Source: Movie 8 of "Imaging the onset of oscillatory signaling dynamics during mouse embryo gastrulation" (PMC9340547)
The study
The authors culture whole mouse embryos on a light-sheet microscope from gastrulation to early somite stages. They film a reporter of the segmentation clock gene Lfng and test what Notch signalling contributes to its activity.

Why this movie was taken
It is the drug arm of the Notch experiments; an untreated control was filmed separately. One living embryo carries LuVeLu, a Venus-based fluorescent reporter driven by Lfng regulatory sequence (cyan, brighter when reporter signal is higher). It is kept in 50 µM DAPT, a gamma-secretase inhibitor that prevents ligand-activated Notch signalling. Treatment began about 12 h before filming, at mid to late streak stage, and continued throughout. Both panels show the same embryo as maximum intensity projections: posterior view (top) and distal view (bottom). The printed clock (h:min) runs from -00:48 to 21:12; zero is a reference time set by the authors at early allantois bud stage. Frames are about 12 min apart (inferred from the clock and frame count). Scale bar 200 µm.

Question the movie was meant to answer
Where and when is the Lfng reporter active, and how does its signal change over time, when Notch signalling is inhibited?

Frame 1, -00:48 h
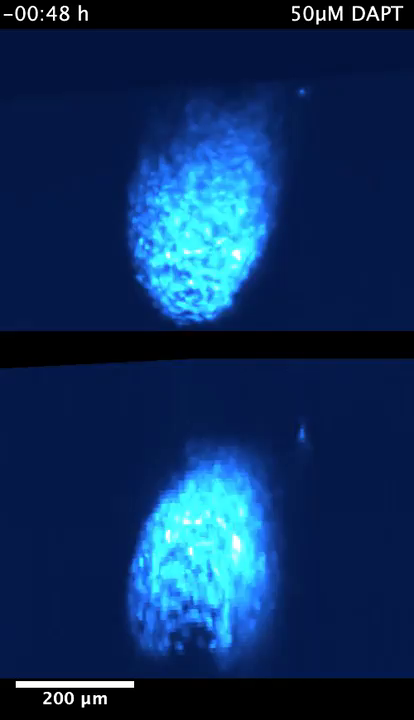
The embryo is near the end of gastrulation, a cup in which epiblast cells leave the epithelium through the posterior primitive streak and spread as mesoderm, some of which will become the presomitic mesoderm that segments into somites. In that tissue, ligand binding normally lets gamma-secretase cleave Notch. The freed intracellular domain then works with RBPJ to switch on targets including Lfng, whose glycosyltransferase product modifies Notch and feeds back on signalling. With Hes7 repression and rapid turnover of messages and proteins, this produces waves of expression. LuVeLu's Venus is built to be short-lived, so its brightness should follow recent Lfng regulatory activity.

DAPT blocks the cleavage step, so the test is whether Lfng needs Notch input to start, to persist or to oscillate. After about 12 h in drug, the reporter is clearly active: many cells across the posterior and distal embryo carry Venus, unequally from cell to cell, and signal fades toward the proximal, extraembryonic end. In the distal view two flanking arms surround a dimmer gap, probably mesodermal wings that leave the anterior midline unlabelled. Reporter activity therefore survives this treatment, through Notch-independent input or incomplete inhibition. One frame cannot show whether it oscillates, and no somites are visible.

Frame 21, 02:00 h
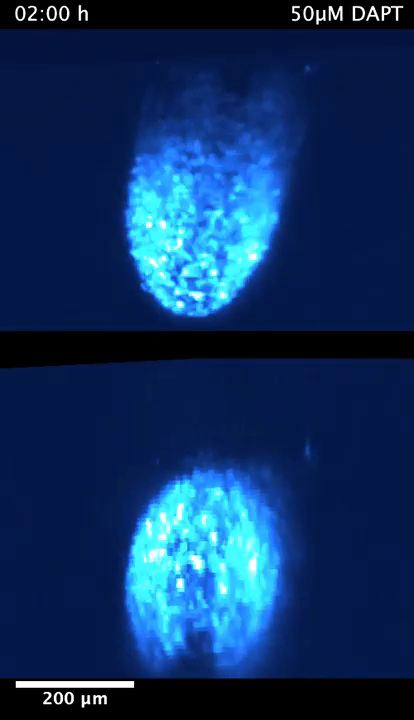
Lfng reporter activity rises and then shifts outward in an orderly pattern despite the drug. Venus climbs in the posterior-distal mesoderm by about -00:24, peaks near the midline at about 00:00 and is strong on both flanks by 00:12. From 00:36 the tissue nearer the midline dims while the two wings stay bright; their anterior parts peak later, at roughly 00:24 to 00:48. By 02:00 even the flank peaks have softened, and the posterior view shows a dimmer strip along the streak region.

This resembles one pulse of expression spreading from the streak into the lateral mesoderm, so the spatial coordination probably persists with gamma-secretase inhibited. A similar broad pulse appears in the same study's untreated, RBPJ-null and Hes7-null embryos, so it probably needs neither Notch-RBPJ signalling nor Hes7 repression; a transient FGF or Wnt input is a guess. Venus-positive cells migrating outward and being replaced by dimmer, newly ingressed cells could also contribute to the shift, as could slight rotation of the embryo. A single rise and fall does not establish oscillation; a second rise near the streak would.

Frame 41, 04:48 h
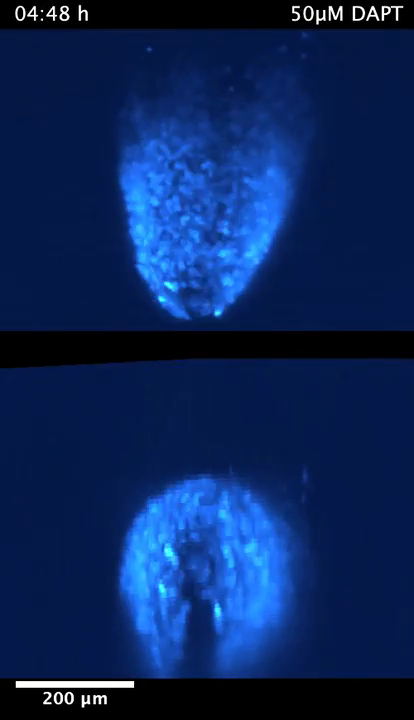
Lfng reporter activity winds down across the mesoderm. Venus falls steadily from 02:00 to about 03:48 and then nearly levels off until about 04:36, leaving the wings dim but still labelled. With a short-lived reporter, this suggests that transcription has dropped while existing Venus is degraded. The pulse also declines in the same study's untreated, RBPJ-null and Hes7-null embryos, so the fall need not reflect the drug or repression by Hes7; its input may simply end. Some bleaching could contribute. Near the streak there is no outright second rise, but the pause between 03:48 and 04:36 could be a faint renewal of expression superimposed on the decay, so oscillation is neither shown nor excluded.

The distal midline loses signal most completely. By 03:24 scattered Venus-positive cells there have thinned out, and by 04:48 an almost unlabelled channel runs from the anterior midline to the distal tip. This probably marks the node and emerging axial mesoderm between the paraxial wings. A few cells along the channel's edges stay bright against the general decline, so reporter control differs locally; they may be perinodal or medial paraxial cells, but their identity is uncertain.

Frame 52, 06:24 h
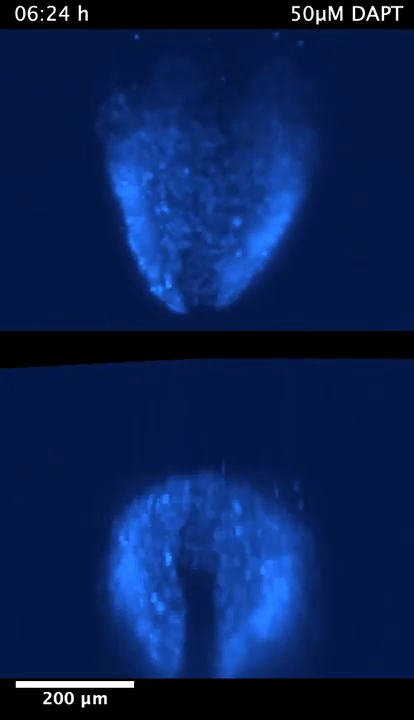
Lfng reporter activity separates into two zones. Mesoderm near the streak and midline loses Venus quickly, by roughly 40% between 04:48 and 06:24 and fastest from 05:12 to 06:00, while a lateral band on each flank falls by only about a fifth. The bands therefore stand out because they retain signal better, not because they brighten. General bleaching cannot easily explain this regional difference. They probably represent more advanced presomitic mesoderm, where reporter activity persists longer despite DAPT, although cells packing together could also concentrate signal there. A similar pair of bright lateral bands forms in the study's untreated embryo, so this regional pattern is not peculiar to the drug. There is still no clear second rise near the streak.

The brightest cells beside the midline fade over roughly an hour, so their high activity was temporary. The unlabelled channel becomes straighter and wider, ending bluntly near the distal tip, where the node probably lies. This fits a lengthening axial domain that excludes Lfng activity, with paraxial cells shifting aside as the embryo broadens. No somite boundaries are visible.

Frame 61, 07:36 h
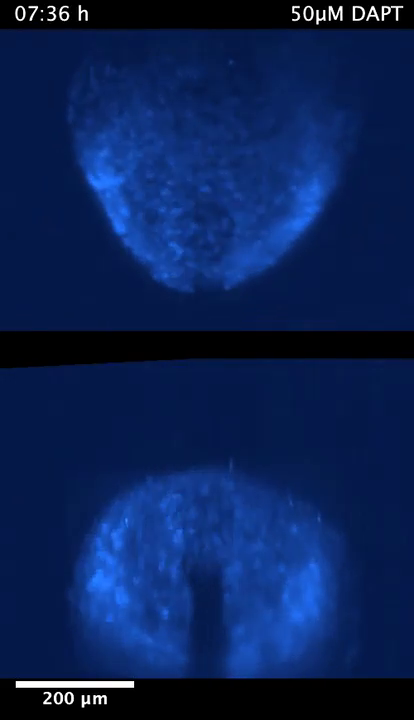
The embryo reshapes quickly while Lfng reporter activity retreats further. The cup widens by roughly 30% in 72 minutes, fastest after about 06:48, and its distal end becomes blunter. Cell division alone is unlikely to do this so fast; expansion of the amniotic cavity and spreading of the germ layers probably contribute, with some rotation possible.

The lateral bands move apart with the tissue. Venus in them dims and contracts, leaving a patchy cluster of bright cells on one flank and a softer band on the other, so high activity is confined to a smaller part of the presumptive presomitic mesoderm. Transcription has probably fallen in the rest, although stretching could also dilute the projected signal.

Beside the blunt end of the unlabelled channel, near the presumed node, a few cells brighten around 06:48 to 07:24 and then mostly fade. Venus in the mesoderm just behind them also stops falling between about 06:24 and 06:48 before declining again. Together these could be a faint cycle of reporter activity hidden in the overall decline, or labelled cells passing through; the change is too small to call a cycle on its own.

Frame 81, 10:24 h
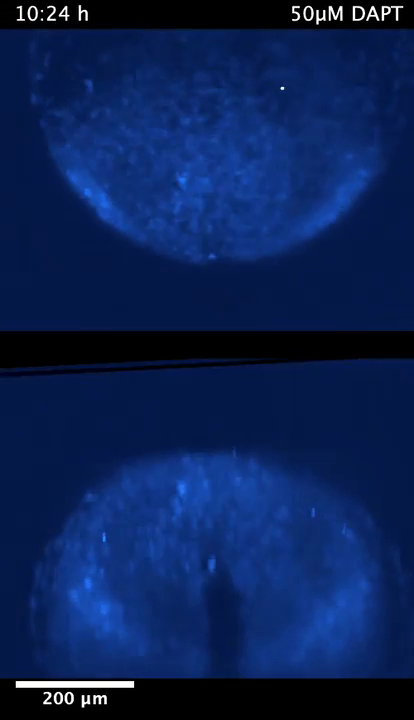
Lfng reporter activity now rises again near the streak, still under DAPT. Posterior mesoderm around and behind the presumed node is dimmest at about 08:00. Venus then climbs there by roughly 70%, peaks near 09:24 with many bright cells fanning from the midline, and falls by about a quarter by 10:24. Medial paraxial tissue between this domain and the lateral bands darkens, while the bands narrow, dim and move apart. Because the flanks dim while the streak brightens, a change in illumination or bleaching cannot explain the pulse.

The rise peaks about 25 minutes later next to the presumed node than farther back along the streak, so it runs anteriorly like a clock wave, though it does not visibly travel into the lateral bands. This meets the earlier test for renewal. FGF or Wnt input with Hes7 feedback could drive it without Notch, as could residual Notch cleavage. The untreated embryo of this study shows similar streak pulses, so timing and place both fit a segmentation-clock cycle. Thickening streak tissue or altered orientation as the cup flattens could contribute to the brightness.

One cell at the channel's posterior end stays bright from about 10:00 as its neighbours fade, so its control differs; it may be perinodal. No somite boundaries are visible.

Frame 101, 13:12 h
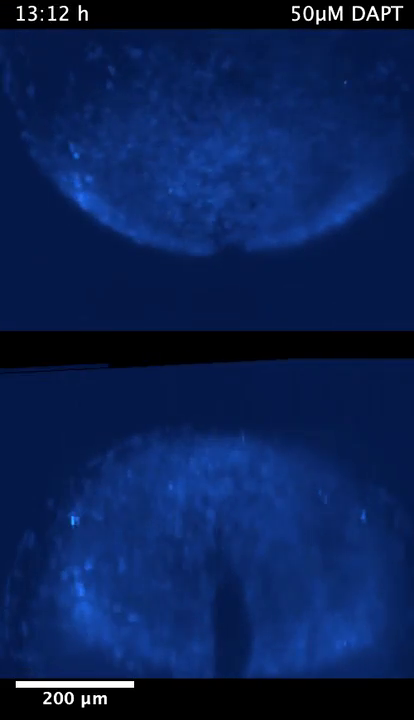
Posterior mesoderm completes another cycle of Lfng reporter activity, still under DAPT. Venus climbs again around the streak by 10:48, is strongest as a broad domain on both sides of the midline by about 11:24, then falls by well over a third to become dim and diffuse by 13:00. This maximum follows the previous one by about 2 h, with a clear trough between them that the lateral tissue does not share, so these are discrete pulses. Their spacing matches the normal mouse clock and the roughly 2.2 h rhythm near the streak in the study's untreated embryo.

The pulse again moves along the axis: the posterior streak peaks at about 11:15 and tissue beside the presumed node at about 12:00. Wave-like expression towards the anterior therefore continues with gamma-secretase inhibited, through Notch-independent input or residual cleavage. No band reaches the lateral tissue.

The lateral bands persist as the embryo broadens, curving anteriorly toward the midline around darker paraxial tissue, a contrast that weakens after 12:12. The bright cell beside the channel loses its signal by 10:48, so its activity was brief. The unlabelled channel widens and gains a narrow posterior extension, while a notch appears at the distal tip, probably the node and axial plate between labelled flanks. No somite boundaries are visible.

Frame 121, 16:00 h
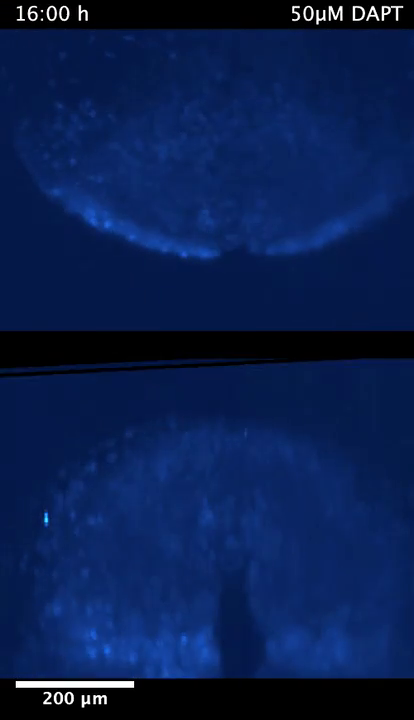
Lfng reporter activity reorganises into paired transverse domains in the anterior paraxial mesoderm while activity near the streak declines in steps. Venus around the streak holds nearly level until about 14:00, falls steeply between 14:12 and 15:12, then pauses again to about 16:00, with a few modestly brighter cells beside the posterior end of the unlabelled channel. No broad bright rise occurs, but these pauses come about 2 h apart and continue the earlier rhythm as weak ripples on a falling baseline, so cycling probably persists at a low level.

The curved lateral bands meanwhile extend medially along their anterior side. By about 15:00 they approach the channel on both flanks, and by 16:00 they abut it as the old lateral ends dim. This probably places the domains in anterior presomitic mesoderm, where Lfng stripes normally precede somite formation. Paraxial cells may be converging on the midline, or medial cells may be switching the reporter on as lateral cells switch it off; embryo tilt could exaggerate the shift. Either way, bilateral regional patterning survives DAPT. The domains become grainy as single cells stand out. No somite boundaries are visible.

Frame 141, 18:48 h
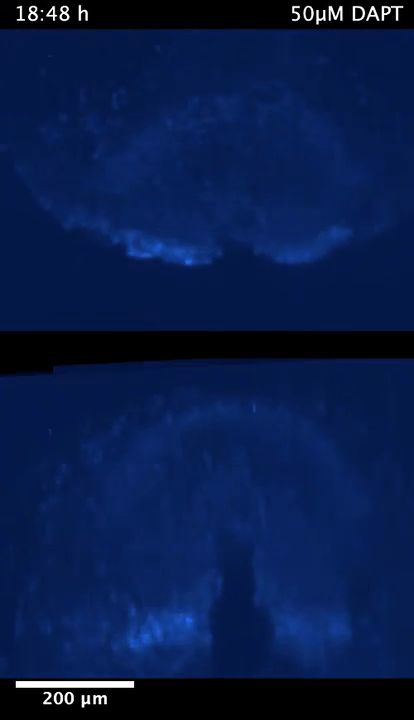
Lfng reporter activity condenses into a compact block of paraxial mesoderm on each side of the midline. Medial cells brighten by about 17:00, while the bright lateral cells on the more strongly labelled flank stay nearly in place and fade by 17:48. This favours cells switching the reporter on medially and off laterally over convergence alone. By 18:24 Venus has also fallen on the anterior side, leaving a short transverse stripe with clearer edges, brighter on one flank.

This resembles the anterior presomitic stripe that normally precedes boundary formation, so its bilateral positioning probably persists in DAPT through Notch-independent patterning or residual cleavage. Many neighbours now brighten together. The labelled tissue also bulges beside the midline, perhaps as mesoderm thickens, but no somite boundary is resolved.

The streak region is very dim, yet mesoderm just behind the channel brightens by roughly a quarter between 17:24 and 18:12 and then fades. This small rise comes about 2 h after the previous pause in the decline, so it probably is another, much weakened clock cycle; alone it would be hard to tell from noise.

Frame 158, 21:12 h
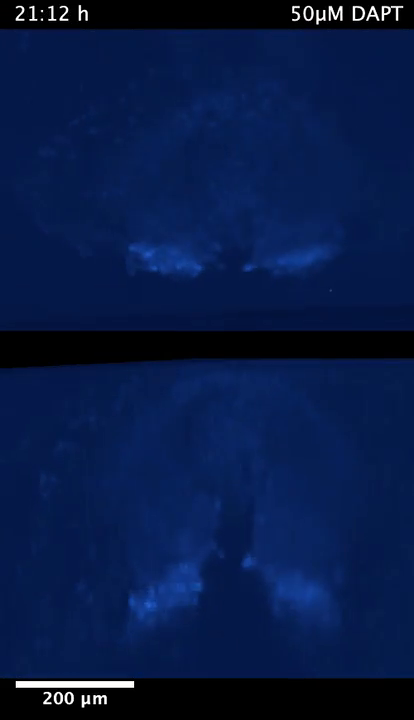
The paraxial mesoderm sharpens its Lfng reporter activity into a compact domain on each flank, still under DAPT. By 19:36 the brighter flank carries a short block with cleaner edges and the mesoderm anterior to it is dim, consistent with switching off in older tissue. After 20:00 this block softens, with a fainter shoulder on its posterior-medial side by 20:48, while its partner brightens modestly, so the flanks become more alike. The shoulder could be new expression in the next tissue to mature, or overlap as the embryo tilts. The block edges suggest segmental prepatterning, but Venus cannot show whether a somite boundary has formed.

A small bright spot beside the axial channel, probably one or a few cells, appears by about 19:36 and persists, unlike earlier brief ones.

Near the streak, a faint midline patch brightens from about 18:48 to 19:48 and fades by 20:48, about 2 h after the previous weak rise. Across the movie, streak-side activity has therefore renewed roughly every 2 h since 09:24, in ever smaller steps. In this embryo, Lfng oscillation and its bilateral anterior patterning both survive DAPT, although the late cycles lie close to background; residual Notch cleavage remains possible.

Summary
Mesoderm leaving the primitive streak normally uses Notch cleavage and delayed negative feedback to express Lfng in waves before segmenting into somites. Under DAPT, Venus still rises across the posterior mesoderm, peaks near 00:00, then dims from the midline outward. By 04:48 the wings are dim around an unlabelled channel, probably the node and axial mesoderm. From 06:24 Venus is retained best in lateral bands, probably more mature presomitic mesoderm, as the embryo broadens rapidly. Streak mesoderm then pulses again, clearly at about 09:24 and 11:24 and ever more faintly near 14:00, 16:00, 18:12 and 19:48, each clear pulse running toward the node. The bands meanwhile reorganise: by 16:00 transverse domains abut the channel, and compact paired blocks remain at 21:12. These resemble anterior presomitic stripes, but no somite boundaries are resolved. Both the Lfng rhythm and its regional pattern thus outlast treatment, probably supported by FGF, Wnt and Hes7, or by residual Notch cleavage.

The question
The movie answers this well for one embryo. Lfng reporter activity is broad in posterior mesoderm at -00:48 to 00:12, lateral from 06:24, and confined to paired paraxial domains from 16:00 to 21:12. Over it runs a rhythm near the streak of about 2.2 h, with two strong cycles (08:00–13:00) and weak later ones; pauses in the decline near 04:00–04:36 and 06:24–06:48 may be earlier faint cycles. The study's untreated embryo shows the same pulse and the same period, as does its RBPJ-null embryo, whereas its Hes7-null embryo has the pulse but no such rhythm. Starting and cycling of the reporter therefore probably do not need Notch but do need Hes7. Streak signal falls much further in DAPT than in the untreated embryo. How much of that is Notch loss cannot be judged from single embryos without proof of inhibition or a bleaching correction, and the treated embryo also starts narrower.

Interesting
The rhythm survives here, yet in older embryos DAPT abolishes presomitic Lfng within 3 h and waves of clock gene expression are lost (PMC2739441). Notch may matter less at the clock's onset than later, or inhibition may be incomplete here; confidence is moderate. Cleaved-Notch staining, and adding the drug at successive stages while filming, would separate these.

Streak signal is far weaker in DAPT than in the RBPJ-null embryo, although both should lack Notch output. Without RBPJ, targets also lose its repression, which might keep Lfng higher; a drug side effect or embryo variation is equally possible. Filming RBPJ-null embryos with and without DAPT would decide.

Streak activity fades while anterior paraxial stripes sharpen (16:00–21:12). Separate inputs may drive the two regions, as distinct Lfng enhancers favour caudal cycling or the anterior stripe in other work (PMC2776510). I am confident of the regional difference, less of its cause. Enhancer-deleted reporters with Mesp2 staining would test it. Single cells that light up beside the axial channel, and the brightness difference between flanks at 18:48, are clear but unexplained; cell tracking and 3D measurement against a constitutive nuclear marker would help.

